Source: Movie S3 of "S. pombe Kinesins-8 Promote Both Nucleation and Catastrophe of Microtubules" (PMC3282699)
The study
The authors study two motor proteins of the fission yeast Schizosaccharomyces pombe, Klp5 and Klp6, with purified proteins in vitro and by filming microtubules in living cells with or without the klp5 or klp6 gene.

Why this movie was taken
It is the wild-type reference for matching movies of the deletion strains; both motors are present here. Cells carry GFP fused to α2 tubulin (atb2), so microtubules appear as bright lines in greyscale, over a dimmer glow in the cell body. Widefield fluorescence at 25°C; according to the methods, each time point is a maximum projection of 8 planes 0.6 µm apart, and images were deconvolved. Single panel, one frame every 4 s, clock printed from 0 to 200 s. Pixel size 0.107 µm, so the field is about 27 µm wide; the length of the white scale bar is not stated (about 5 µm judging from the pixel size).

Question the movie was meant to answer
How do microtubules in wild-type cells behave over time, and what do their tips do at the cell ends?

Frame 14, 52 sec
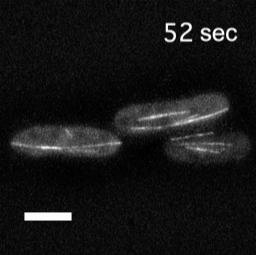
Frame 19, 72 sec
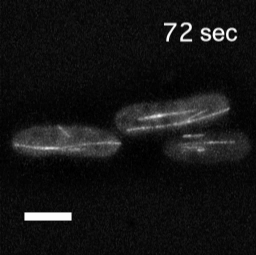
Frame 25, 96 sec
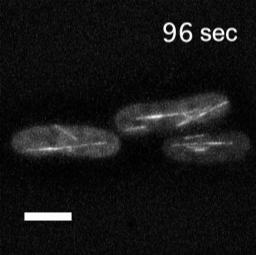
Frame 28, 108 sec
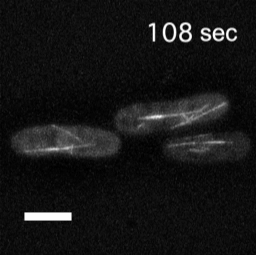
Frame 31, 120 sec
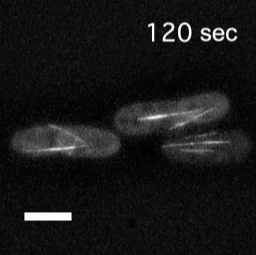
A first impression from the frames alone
A bright focus appears within an existing bundle, lengthens, and later marks where catastrophe stops. Seen: the bundle is fairly even at 0-24 s. A brighter spot stands out near 40 s and becomes a bright stretch by about 68-96 s. When the bundle's other end collapses after 152 s, shrinkage stops near the edge of that stretch by 168-172 s. Known: new microtubules are often nucleated on existing ones in fission yeast, and Ase1 with CLASP can stop shrinkage at overlaps. Inference: the movie may capture an overlap being built about two minutes before it protects the bundle. The notes treat bright stretches as pre-existing.

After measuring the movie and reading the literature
Bundle's middle brightens, then shrinkage stops there
In one of seven yeast microtubule bundles that were followed, the middle became about twice as bright and, roughly two minutes later, a shrinking arm stopped there and an arm regrew, which fits the known way these bundles are built and protected.

What could not be tested comes first. The movie carries only tubulin, as a maximum projection, so nucleation, polarity, Ase1 and CLASP are not seen, and a causal link between the two events rests on one bundle out of seven followed.

Fission yeast interphase microtubules form bundles whose minus ends overlap near the cell middle while plus ends reach out to both ends. In the upper wild-type cell, the middle of one bundle changes from about as bright as its right arm at 0 s to 1.5 times at 40 s and over twice at 96 s. The arm holds near one cytoplasm unit, so per-frame display scaling, bleaching and whole-cell focus do not explain it. The integral nearly doubles without narrowing, which rules out sideways zipping but not strands stacked in depth.

Two points go against the first wording. A weak bright patch about 1 um to the right was already there at 0-20 s. And the stretch lengthens only until about 56 s; its right edge then stays still for about 100 s, in which a tip growing at 1.4 um/min, the rate measured for the bundle's right end, would travel about 2.3 um. A single free new microtubule does not fit; short, paused or slid ones could.

The arrest is clear. The right arm disappears by 172 s, the end stops about 0.4 um outside the earlier edge, and the core is unchanged (2.40 before and after). The arm is back at full strength by 192-200 s, although the core has by then eased to 2.10. A rescue at the overlap fits best, but complete loss of the arm microtubule followed by growth of another is not excluded.

Arrest at a bright edge is not a rule here. Of five collapses scored in S3 and S4, three stop near the edge and two, both in the left cell, do not; a sixth is cut off. These were picked by eye. In the deletion strains, a focus appears and lengthens in S4 and S6, and one arm in S4 stops beside a bright stretch, but no other bundle shows both halves.

The source paper uses the movies for dwell time and says only that arrays depolymerise towards the cell centre. Nucleation on existing microtubules, bundling, sliding and rescue at overlaps are all stated in PMC2996303, and rescue at overlap edges is measured in the spindle in PMC9018073. The result is one illustrative bundle of a known behaviour.

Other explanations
1. Strands stacked in depth join, so a maximum projection brightens without new polymer. In-plane zipping is against the evidence (no narrowing); z-zipping is not excluded and fits fixed edges. About 20%.
2. Sliding of existing microtubules into a denser overlap (Klp2 type). Fits still edges and the early leftward shift of the bright patch; no moving mark resolved. About 15%; may act together with nucleation.
3. Focus, bleaching or display change. Against: ratio inside one bundle doubles while the arm stays at about one cytoplasm unit. Under 5%.
4. No rescue: the arm microtubule vanished because its minus end was at the edge, and another one grew out later. Fits arm loss without core loss. About 25%.
5. The match in place is expected anyway, since arms normally shrink back to the middle. Cannot be separated from a causal link with n = 1.

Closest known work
Nearest, PMC2996303 (Dis1p and bundle organisation, 2010; opened): states that new microtubules are nucleated on existing ones, bundled antiparallel by Ase1 and slid by Klp2, and that shrinking plus ends can be rescued at the central overlap by CLASP bound to Ase1; also scores bright stretches in maximum projections as overlaps. Same: every element of the reading. Left as new: only one bundle followed from brightening to arrest.
PMC9018073 (rescue at midzone edges, 2022; opened): rescues occur most often at overlap edges in the anaphase spindle and their placing needs Ase1. Differs: mitosis.
PMC6468777 (tubulin quantification, 2019; opened): interphase arms mostly one microtubule, overlap 1.0-1.2 um on average. Differs: no overlap birth followed.
Bratman and Chang 2007 known only as cited in PMC9018073; the id I tried was not available. PMC2989437 and PMC3989768 (Mto1) seen only as search hits, not opened.

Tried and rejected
Whole-cell focus or display scaling (ratios inside the bundle reject it). Saturation. In-plane zipping. By-eye growth of 2.5 um/min (replaced by 1.4 um/min). Lower-right cell as a repeat of arrest (left end still shrinking at the end; tracker unreliable there before about 40 s). Left cell as a repeat of arrest (failed on both arms). Exact collapse speed (a crossing filament at x about 180-195 hides the tip). Absolute microtubule counts (unit uncertain: distal arm 0.5-0.7, proximal 0.9-1.1).

